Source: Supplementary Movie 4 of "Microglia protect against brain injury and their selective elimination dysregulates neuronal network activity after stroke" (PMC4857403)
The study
The authors remove microglia from the mouse brain by feeding the CSF1R inhibitor PLX3397 for 3 weeks, block the middle cerebral artery for 60 min with a remotely operated filament, then restore flow, and follow cortical neurons by in vivo two-photon calcium imaging, comparing with mice that keep their microglia.

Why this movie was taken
It shows the microglia-depleted condition. Neurons of the cerebral cortex express the calcium sensor GCaMP6s (green, brighter when calcium rises), delivered by AAV about two weeks earlier; microglia are not labelled. The mouse is under light isoflurane. Single panel, one 2 min recording by resonant scanning at 31.25 frames per second; the printed clock (min:s) runs from 00:00 to 01:59. Many frames in the file are repeats. Whether this recording is from the occlusion or the reperfusion period is not stated. No scale bar is visible; recordings were made at 1 µm per pixel, but the movie may be cropped or resized.

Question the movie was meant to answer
How does the calcium signal of cortical neurons and of the surrounding tissue behave over two minutes after ischaemia in a brain without microglia?

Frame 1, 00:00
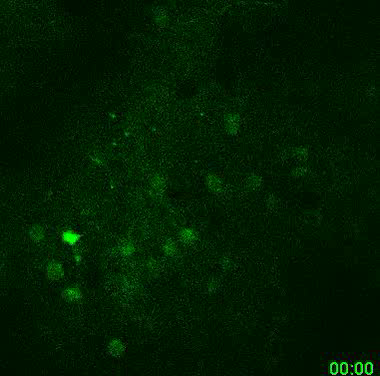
Neurons of the mouse cortex are being followed through their own calcium. They normally keep cytosolic calcium near 100 nM, using ATP-driven pumps and Na+/Ca2+ exchange that relies on the sodium gradient. Spikes open voltage-gated channels, and glutamate opens NMDA receptors, so GCaMP6s brightens within a fraction of a second and fades over a second or more. Between the somata lies neuropil, the mesh of dendrites and axons, whose pooled signal reports local network activity. Ischaemia cuts ATP, so ion gradients run down, glutamate accumulates and neurons can depolarise together, sometimes as a spreading wave. Microglia contact neurons and sense released ATP, and in other work they restrain excessive firing; here they have been depleted, so the test is whether calcium stays controlled without them.

At this moment most of the network looks quiet: roughly twenty somata are faint, and the neuropil between them is only weakly fluorescent, so no tissue-wide calcium load is evident. One neuron is the exception, its compact soma far brighter than its neighbours. It may be bursting, or be injured and unable to clear calcium, or simply express much more sensor; one frame cannot separate these. The small bright points above it are probably dendrites or axons crossing the imaging plane.

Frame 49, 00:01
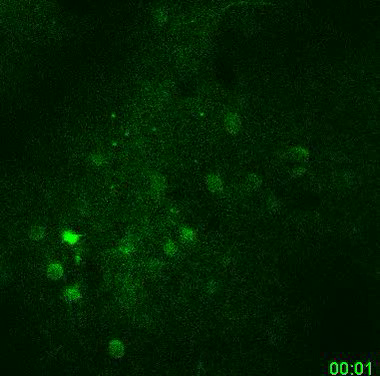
The network is entering a shared calcium rise. Within this first second or so the neuropil brightens by roughly 7% across the field, with no front, and several somata climb with it. The round neuron just below the very bright one rises most and stays up, and a neuron far to the right, beyond the pair at right of centre, starts to brighten too.

Neuropil and scattered somata moving together suggest a volley of synaptic input, with spikes opening voltage-gated calcium channels in the cells it recruits. Isoflurane alone can pace such volleys: in anaesthetised rats, slow calcium waves recur 9 to 15 times a minute (PMC5658067). Other somata, such as the one above the left-hand cell of that pair, hardly change, so a focus shift is unlikely to be the main cause.

The very bright neuron neither flares nor fades, which favours a sustained calcium load or heavy sensor expression, although a second is too short to decide. Without a microglia-containing comparison, the rise says nothing yet about what depletion does.

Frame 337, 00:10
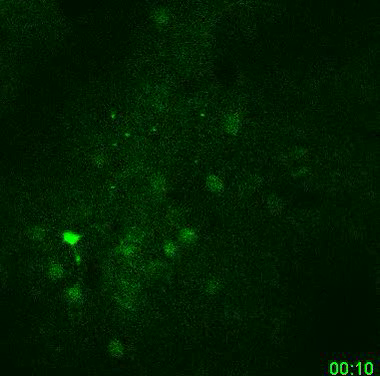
The network goes through two shared calcium bouts and returns to its low level by 00:10. The neuropil climbs to about 13% above baseline by 00:03, falls by 00:07, rises again by about 10% near 00:09 and falls once more. At least seven somata peak during the first bout, between 00:02 and 00:05: the far-right neuron, the right-hand cell of the pair at right of centre, the soma above the central neuropil, and the cluster around and below the very bright neuron. Synaptic volleys that drive spikes in some cells but not others would explain this.

The neuropil recovers within two or three seconds, so pooled calcium is being extruded well. The somata decline more slowly, and two below the very bright neuron still hold more than half of their peak at 00:10. The left-hand cell of the pair keeps its brightness, so the dimming elsewhere is calcium clearance and not tissue movement.

The very bright neuron holds steady, and so does the thin process beneath it, which is not saturated. That argues against a finished burst and leaves sustained load or heavy sensor expression. The bouts rise everywhere together, with no travelling front.

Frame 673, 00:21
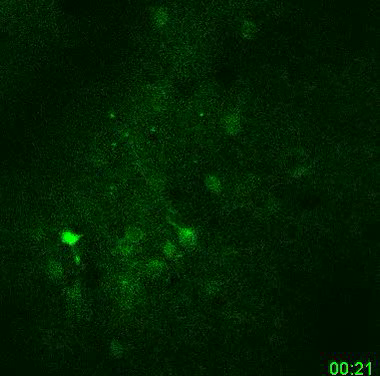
Individual neurons fire on top of weak shared bouts. The neuropil sits at its lowest at 00:12, then brightens by about 8% near 00:14. Just above the central neuropil one neuron lights up with it as a ring, sensor in the cytoplasm around a nucleus that excludes it, as is typical of healthy GCaMP cells, and the round neuron below the very bright one rises slightly again. A second ring cell, below and to the right of the first, brightens around 00:18.

By 00:21 the neuropil climbs once more. A neuron to the right of the ring cells brightens with its proximal dendrite, and a soma near the upper edge appears in the same second, so these distant cells probably share synaptic input. Spikes invading the dendrite would open calcium channels there.

The somata below the very bright neuron keep dimming smoothly from their 00:05 peak. One took about 5 s to fall halfway, whereas virally delivered GCaMP6s itself falls by half in roughly 2 s (PMC4177405), so residual firing or slow extrusion is likely. The very bright neuron stays steady without a visible nucleus, a pattern linked elsewhere to stressed, overexpressing cells, though saturation could hide one. No wave travels through the neuropil.

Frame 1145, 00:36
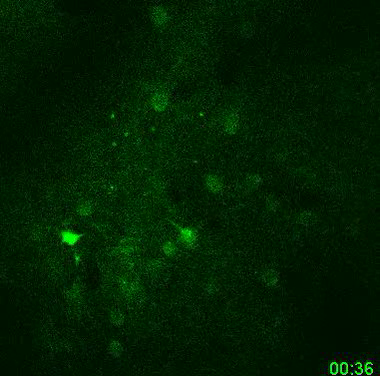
The neuron that began brightening at 00:21 goes through a strong calcium event involving much of its dendritic tree. Its soma and several long dendrites peak together at about 00:23, then the dendrites fall by half or more by 00:27 and are nearly gone by 00:31 to 00:33. A strong spike burst back-propagating into the dendrites would explain this, perhaps aided by NMDA-receptor input. Thin dendrites probably clear calcium sooner because they have more pump-bearing membrane per volume. The soma still holds more than half of its rise at 00:36, so it is either still firing or extruding calcium slowly.

This event falls within a shared bout, and others follow: the neuropil rises about 11% at 00:22, 12% near 00:27 and 10% near 00:36. At 00:26 to 00:28 a soma near the bottom, one at the lower right and the right-hand cell of the pair fire within about two seconds; the upper central soma and the lower-right one fire at 00:35 to 00:36. Each bout recruits a different handful of neurons, which suggests common input reaching cells of varying excitability and not a spreading wave. A soma above the very bright neuron rises in steps from 00:31. The very bright neuron still does not decay.

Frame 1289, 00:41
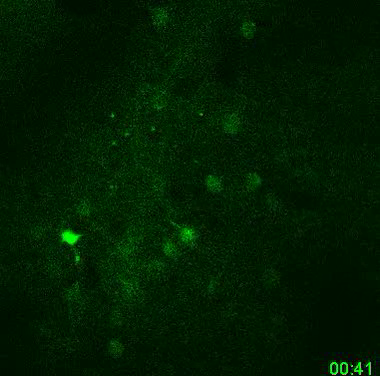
A shared bout is fading, and calcium passes through a few neurons as it does. The neuropil falls from about 10% above baseline to about 3%. The upper central soma peaks near 00:38 and loses half of its signal in about 3 s, so it probably stopped firing and is extruding its calcium. As it declines, the neuron near the upper right edge, which also fired at 00:21, lights up again from 00:38 and more strongly, and the right-hand cell of the pair at right of centre strengthens by about 00:40. These cells lie far apart with no front between them, so separate spike bursts fit better than a wave.

The neuron that had the dendritic event keeps about half of its rise, together with a faint proximal stump. Some 17 s after its peak, that is long for GCaMP6s decay alone, so continued firing or slowed clearance is likely.

A lower-right soma that fired near 00:35 loses about half its signal, while the left-hand cell of the pair stays level, so this is calcium clearance and not a focus shift. The very bright neuron remains unchanged.

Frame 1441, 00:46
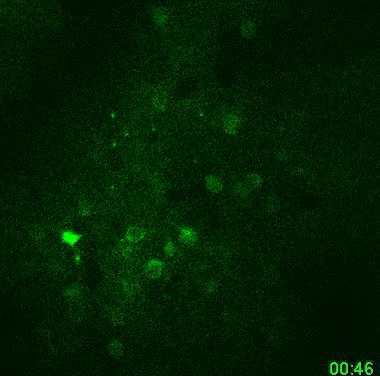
A new shared bout recruits two neighbouring ring cells within about a second of each other, after roughly three quiet seconds. The neuropil is at baseline at 00:42 and brightens by about 11% by 00:45 to 00:46. The cell just above the central neuropil, which fired at 00:12 to 00:14, brightens as a ring from 00:44; the second, below and to its right, follows about a second later. The soma above the very bright neuron and one near the bottom rise slightly at the same time. Both rings had fired before and recovered, so their pumps and sodium gradient probably still work.

Neuropil and scattered somata rising together fit a volley of shared synaptic input. Spreading depolarisation, which travels as a front and loads nearly every neuron, does not fit: the neuropil brightens everywhere at once, and the small soma beside the dendrite-bearing neuron stays level.

A faint soma also emerges between the pair at right of centre, while the pair's right-hand cell and the upper right neuron dim, consistent with calcium extrusion. The very bright neuron is unchanged.

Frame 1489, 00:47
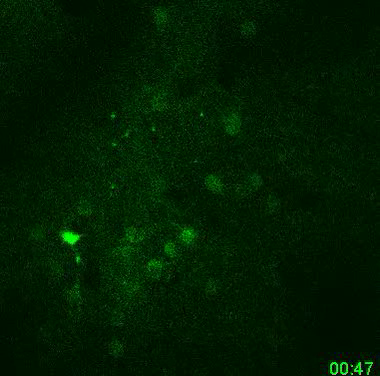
The bout that recruited the two ring cells is already over, and no other cell takes over. The neuropil drops from about 10% above baseline to about 3% within a second and a half, and both rings fade with it. The synaptic volley has probably ended, and processes and somata are extruding the calcium it let in, with no sign of sustained loading.

The faint soma between the pair at right of centre weakens too, which fits the end of the same input. The left-hand cell of that pair and the small soma beside the dendrite-bearing neuron keep their brightness, so the fading elsewhere is better explained by calcium than by tissue moving out of focus. The lower ring cell now shows mainly a brighter cap, probably because the signal has become too weak to outline the whole rim.

The dendrite-bearing neuron stays lit and the very bright neuron is unchanged.

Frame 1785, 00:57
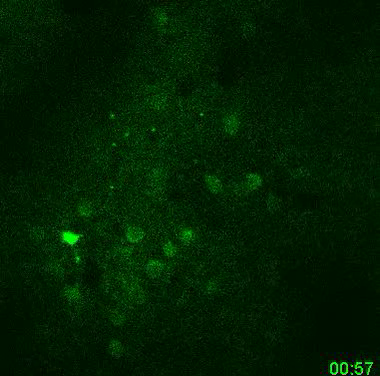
Neurons fire in overlapping bursts during several weak shared bouts, and the clearest event belongs to the right-hand cell of the pair at right of centre. It begins to rise about 00:49, peaks at 00:52 to 00:53 at roughly three times its starting signal, and has only partly faded by 00:57. Its partner stays level throughout, so repeated spikes probably kept calcium channels opening for several seconds. Around 00:52 a soma low in the central group and one below the very bright neuron also rise, then weaken.

The lower ring cell lights again by 00:48 to 00:50 and the one above the central neuropil by 00:50, and both dim by 00:53 to 00:55. They rise once more toward 00:57, as do the soma above the very bright neuron and the upper central soma, while the neuropil climbs to about 10% above baseline: another shared volley is starting. Repeated firing with recovery between bouts argues that these cells still restore their ion gradients.

The dendrite-bearing neuron is now dimmer, favouring slow clearance or waning firing over permanent overload. The very bright neuron is unchanged, and no front crosses the neuropil.

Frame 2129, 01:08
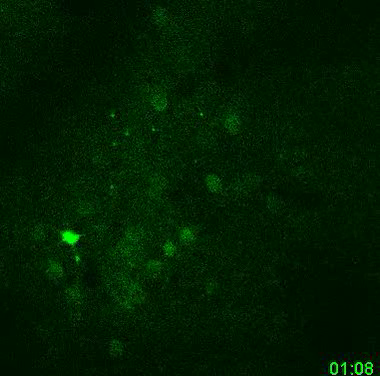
The strongest shared bout so far sweeps several neurons into firing without loading the tissue. The neuropil reaches about 16% above baseline at 00:58. The upper central soma, the cell above the central neuropil, the lower ring cell and a small soma touching it all brighten between 00:57 and 01:01, joined by a neuron far to the right at 01:00. A volley of shared synaptic input best explains cells this far apart acting together. The somata then fade over several seconds.

A weaker bout follows near 01:06, about 9% in the neuropil. With it the round neuron below the very bright one, which had started to rise at 01:00, brightens further, and a faint ring-shaped soma appears near the base of the central neuropil. A thin oblique process there, probably a dendrite, is lit from about 01:00 to 01:04. By 01:08 the neuropil is nearly back at baseline.

The right-hand cell of the pair at right of centre sinks almost into background while its partner holds steady, so it has probably stopped firing and extruded its calcium. The very bright neuron is unchanged. The bouts appear everywhere at once, with no travelling front.

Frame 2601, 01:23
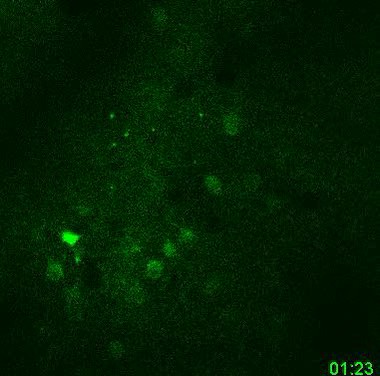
The clearest calcium event now comes from the lower ring cell, which fires again after largely fading. From a partial cap at 01:08 it begins to brighten by 01:11, peaks near 01:16 at roughly three to four times its starting signal, as a full ring around a dark nucleus, and still holds most of that at 01:23. Its fall takes about 10 s to reach half, far longer than GCaMP6s itself, so continued firing or slow clearance is likely.

Other neurons act around the same time. The upper central soma peaks at 01:12 and sinks into background by 01:18; the soma above the very bright neuron and a far-right neuron rise briefly at 01:15; the neuron above the central neuropil manages only a small rise at 01:13. The neuropil makes weak bouts of 6 to 7% near 01:12, 01:20 and 01:23, with a return to baseline at 01:18. The round neuron below the very bright one dims by 01:18 and fires again at 01:20 and 01:23, in step with the last two. Shared input thus seems to set the timing, while each cell's response varies widely.

The very bright neuron is unchanged, and no wave crosses the neuropil.

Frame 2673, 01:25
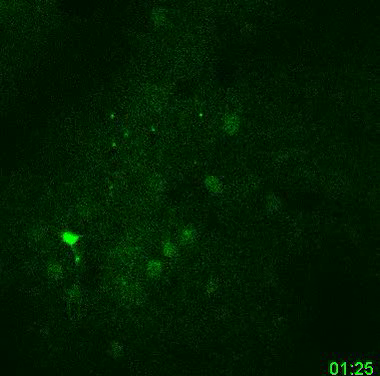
The weak bout at 01:23 ends and the network drops to its resting calcium level. The neuropil falls from about 6% above baseline to baseline in two seconds. The round neuron below the very bright one loses about a third of its signal, and the lower ring cell continues its slow decline from the event that peaked near 01:16 and loses its ring outline. These cells have probably stopped firing and are extruding calcium. The left-hand cell of the pair at right of centre keeps its brightness, so the dimming is selective and not a general loss of focus.

With its surroundings darker, the thin process beneath the very bright neuron can be traced to its soma, so it is probably this cell's own neurite and not one passing by. The neurite is not saturated, yet its signal stays as steady as the soma's, so this neuron shows no burst-like transients. That favours a constant calcium load or heavy sensor expression over repeated firing.

The dendrite-bearing neuron and its small neighbour hold nearly steady, and no wave crosses the neuropil.

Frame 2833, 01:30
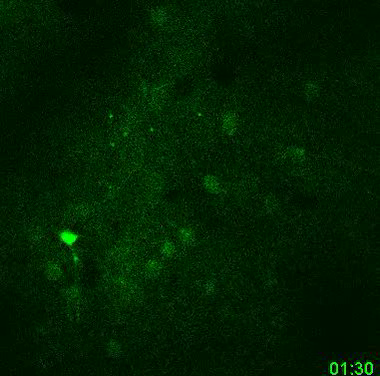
The cortex starts another shared calcium rise after its longest quiet spell so far. From 01:25 to 01:29 the neuropil stays at its lowest level, and the lowest of the three neurons in the oblique row beside the central neuropil keeps fading, probably clearing calcium. Then, in little more than a second, the neuropil brightens by more than 10% across the field, and two upper-right neurons light up together at 01:30.

Neuropil and somata rising together suggest a volley of synaptic input, like the bouts earlier in the recording and like the slow waves isoflurane paces elsewhere (PMC5658067). The long silence beforehand may have let synapses and excitability recover, which could make this volley strong. A spreading depolarisation is less likely, since the rise is weak, has no visible front and leaves many somata unrecruited.

The tissue slides sideways by less than a tenth of a cell body, but most of that happens from 01:26 to 01:29, while the neuropil stays flat, so movement does not explain the rise. Whether the neuropil decays or keeps climbing will help to exclude depolarisation. The very bright neuron is unchanged.

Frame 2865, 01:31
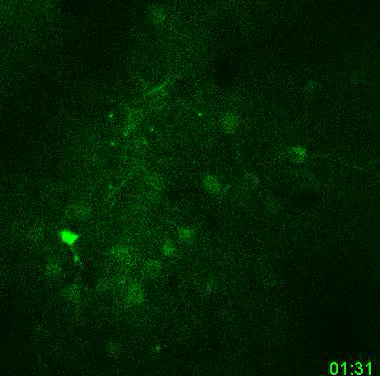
The shared rise keeps building over this second, and the neuropil goes from about 12% to 18% above baseline, slightly more than in any earlier bout. It still has no front and leaves many somata dark, which argues against spreading depolarisation, in which failing gradients would load most neurons with calcium.

The lower of the two upper-right neurons brightens into a compact soma with a long, thin process running outward, while the upper one stays faint. Spikes invading a dendrite would light such a process. Within the lower central neuropil a ring-shaped soma and a second, less distinct one emerge, and oblique processes, probably dendrites, sharpen higher up. Dendrites and somata lighting in the same second as the neuropil suggest that a strong synaptic volley is reaching many processes at once and firing a minority of cells.

The left-hand cell of the pair at right of centre and the small neighbour of the dendrite-bearing neuron hold steady, so the imaging plane has probably not moved much in depth. The very bright neuron is unchanged.

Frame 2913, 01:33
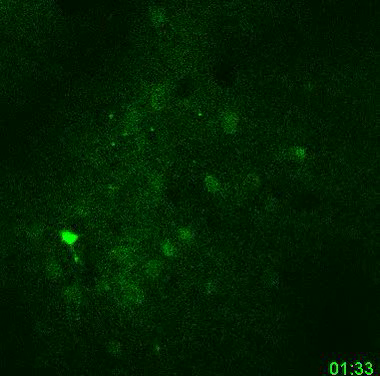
The shared rise has peaked and is subsiding, so these neurons are not sliding into a common calcium overload. The neuropil falls from about 18% above baseline at 01:31 to about 10% by 01:33, still above its earlier low. A decline of this size within a second and a half suits extrusion after a brief synaptic volley. In the paper's companion recording of ischaemic spreading depolarisation, by contrast, the signal rises about fourfold behind a moving front and stays up for tens of seconds.

Somata outlast the neuropil. The lower upper-right neuron peaks near 01:32 and is only starting to dim, though its long process fades. At the upper end of the neuropil the oblique processes weaken while the upper central soma lights as a ring, a late spike response in a cell that has fired several times before. The dark round profile beside it, probably a vessel in cross-section, has been there throughout and keeps its contrast, so the change is not a shift in depth.

The very bright neuron and its neurite stay lit.

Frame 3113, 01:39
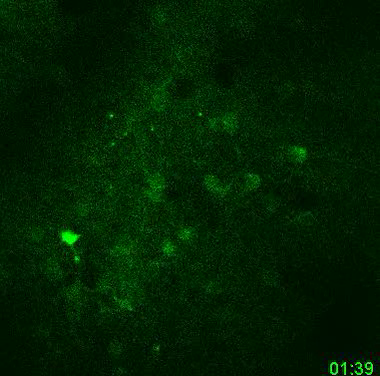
Two more shared bouts follow in quick succession, each with its own recovery. The neuropil reaches about 15% above baseline at 01:34, falls to about 2% by 01:37 and climbs to about 18% by 01:39. The lower upper-right neuron, the right-hand cell of the pair at right of centre, the soma above the central neuropil and the oblique process at its base brighten, dim and brighten again with it. Recurrent synaptic volleys, such as isoflurane-paced population bursts, would explain this, with calcium extruded between them.

Beside the left-hand cell of the pair a thin crescent lights at 01:34, fades and lights again at 01:38, while the oval soma itself hardly changes. It is probably a dendrite or part of a neighbouring cell hugging the soma and responding to the same volleys. A small soma beside the one above the pair also lights up. Structures that switch on next to unchanged cells point to calcium and not to a moving focus.

With bouts packed closer than before, the network looks more excitable than a minute ago, though a change in anaesthetic depth could do the same. The very bright neuron does not decay, and no front spreads.

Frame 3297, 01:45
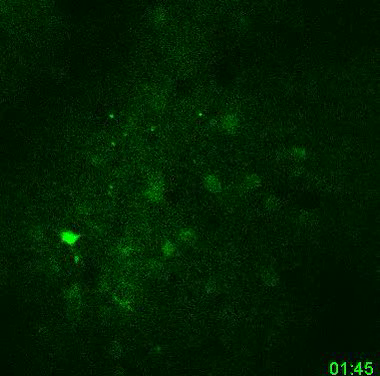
The strongest bout of the recording peaks and then fades in steps. The neuropil stays near 20% above baseline until about 01:41, dips, makes a smaller rebound near 01:44 and is down to about 9% by 01:45. During the plateau the oblique process at the base of the neuropil reaches its brightest and a ring-shaped neuron far to the right lights up; the soma above the very bright neuron follows by 01:43 and a lower-right soma by 01:44. A prolonged or repeated synaptic volley would keep calcium entering like this.

The fall shows clearance. The lower upper-right neuron loses about half its signal and the right-hand cell of the pair at right of centre about a third. The crescent beside the left-hand cell of the pair fades, partly returns around 01:44 with the neuropil rebound and disappears by 01:45, so it is probably an active process obeying the same input, since the oval soma stays level.

The central soma and the dendrite-bearing neuron stay visible, and the very bright neuron does not decay. Even this bout leaves many neurons dark and carries no wave.

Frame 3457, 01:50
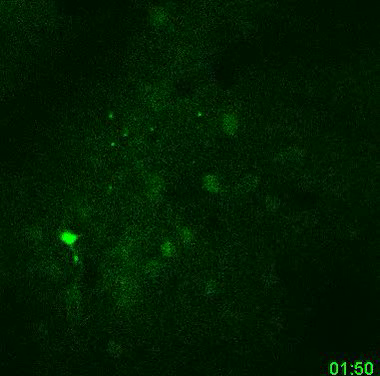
The network returns to its resting calcium level, and no neuron starts a clear new burst. The neuropil falls from about 7% above baseline to baseline, interrupted by one small bump near 01:47. The lower upper-right neuron loses about two thirds of its signal and fades to a faint smear, the right-hand cell of the pair at right of centre halves to a dim outline, and the central soma weakens, while the left-hand partner holds its signal. Decline over several seconds in some cells but not their neighbours fits calcium extrusion after firing stops.

The oblique process at the base of the neuropil, probably a dendrite, fades from about 01:46 into a diffuse haze and loses most of its signal by 01:50, as expected if it too is clearing calcium. After the strongest bouts of the recording, this return to baseline says that pumps and exchangers in these cells and processes still have enough energy to work.

The dendrite-bearing neuron and its small neighbour persist, so their baselines are probably high. The very bright neuron still does not decay, and the neuropil carries no wave.

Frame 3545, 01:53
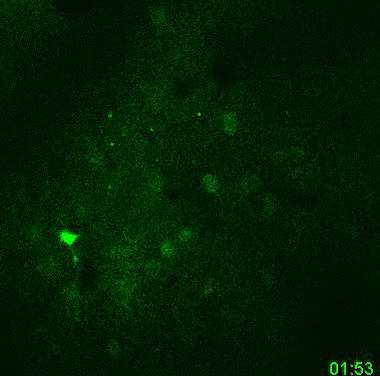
A new shared rise begins in the neuropil before any neuron fires strongly. The network is at rest until about 01:51, then the neuropil brightens diffusely to about 9% above baseline by 01:53, without a front. Few somata join: a faint one below the small bright points appears by 01:53. Weak synaptic input reaching dendrites and axons, mostly below the threshold for somatic bursts, would look like this; a spreading depolarisation would recruit nearly every cell.

The tissue slides sideways again, by less than a tenth of a cell body, and one of the small bright points weakens, so a slight shift may contribute to individual details. The lowest cell of the oblique row blends into the brighter neuropil around it.

The dendrite-bearing neuron and its small neighbour keep their signal, and the very bright neuron's calcium signal still does not decay. The short taper on one side of that neuron, present since the start, is probably the base of a second process.

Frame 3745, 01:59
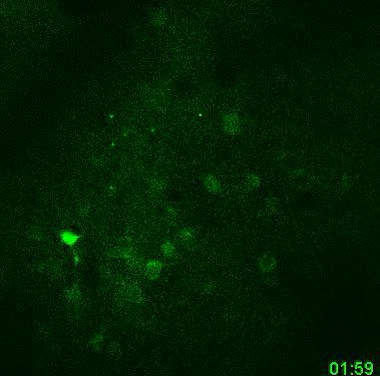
The recording ends with another shared bout that fires several scattered neurons without tipping the network into calcium overload. The neuropil reaches about 13% above baseline near 01:56 to 01:57. Within about two seconds the lowest cell of the oblique row, a ring-shaped neuron at the lower right and a tapering soma near the bottom, pyramidal-like with a process toward the neuropil, all light up; a ring in the lower central neuropil and the right-hand cell of the pair at right of centre follow by 01:57. The tapering soma loses about a third of its signal by 01:59, while the two clear rings persist with dark nuclei. Shared synaptic input would time this; silent somata such as the left-hand cell of the pair stay level, so a depth shift is unlikely.

The neuropil carries no front. Over two minutes its calcium rose in brief, field-wide bouts and fell back each time, and most somatic events were reversible, so these neurons probably still extrude calcium without microglia, although many somata did so slowly. The very bright neuron never decayed, and its overload remains unproven. Whether depletion altered firing needs the microglia-containing comparison.

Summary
Cortical neurons admit calcium through voltage-gated channels and NMDA receptors, then extrude it with ATP-driven pumps and sodium-dependent exchange. Ischaemia threatens both, so a return to baseline indicates whether ion gradients still hold. GCaMP6s reported recurrent shared bouts. The neuropil brightened about 17 times in two minutes, by 6 to 20% in displayed brightness, everywhere at once and not as a front, and each bout fired a different handful of neurons. Notable bouts came at 00:03, 00:27, 00:58, 01:31 and 01:34, with the strongest at 01:39–01:41; quiet gaps at 00:12, 01:25–01:29 and 01:50 returned the neuropil to the same low level. One neuron lit its soma and long dendrites at 00:23; the dendrites largely faded by 00:31, while the soma took about 18 s to lose half its rise. A ring-shaped neuron beside the central neuropil fired repeatedly, most strongly near 01:16. One very bright neuron never changed. Silent somata and a vessel shadow stayed constant, so focus shifts explain little. No spreading wave or tissue-wide overload appeared.

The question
The movie answers partly. In this microglia-depleted cortex, calcium behaved as repeated, reversible, field-wide bouts in the neuropil with sparse somatic firing locked to them: about 63% of somatic onsets fell in the third of the time when the neuropil was rising. Rest at 01:25–01:29, bouts from 01:30 to 01:45 and rest again at 01:50 show this best. Neuropil recovery within seconds says that most processes could still clear calcium, whereas somatic half-times of 3 to 18 s exceed the roughly 2 s of virally delivered GCaMP6s (PMC4177405), so prolonged firing or slowed clearance is possible. The companion movie of ischaemic spreading depolarisation shows what is absent here: a front crossing the field in about 3 s, a fourfold rise and tens of seconds of high calcium. Reduced spreading depolarisation without microglia is reported elsewhere (PMC9259539), but one two-minute clip cannot show it. Similar small bouts precede KCl in the companion depleted recording, so they need not come from ischaemia. There is no matched control or pre-ischaemic baseline, and the stroke phase is unstated.

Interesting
First, the bouts recur about 8 to 9 times a minute, close to the 9 to 15 slow calcium waves a minute seen under isoflurane in rats (PMC5658067). Anaesthesia may therefore pace them, with depletion or ischaemia changing only their size. I am confident that the bouts are real calcium signals, but not of their cause. Simultaneous EEG at fixed isoflurane, before and after occlusion, with and without microglia, would test it.

Second, the very bright neuron shows no dark nucleus, and its neurite, which is not saturated, is also constant for two minutes. Sensor accumulating in the nucleus accompanies poor health in overexpressing cells elsewhere (PMC4177405), but chronic calcium overload would look similar, and saturation hides the soma's interior. A calcium-independent red marker, lower laser power, pre-stroke imaging and later death staining would separate these.

Third, after the 00:23 event the dendrites lost signal well before the soma. Thin dendrites may clear calcium faster, or the soma may have kept firing. I am confident of the order, not of the mechanism. Targeted electrical recording with volumetric imaging would test it.

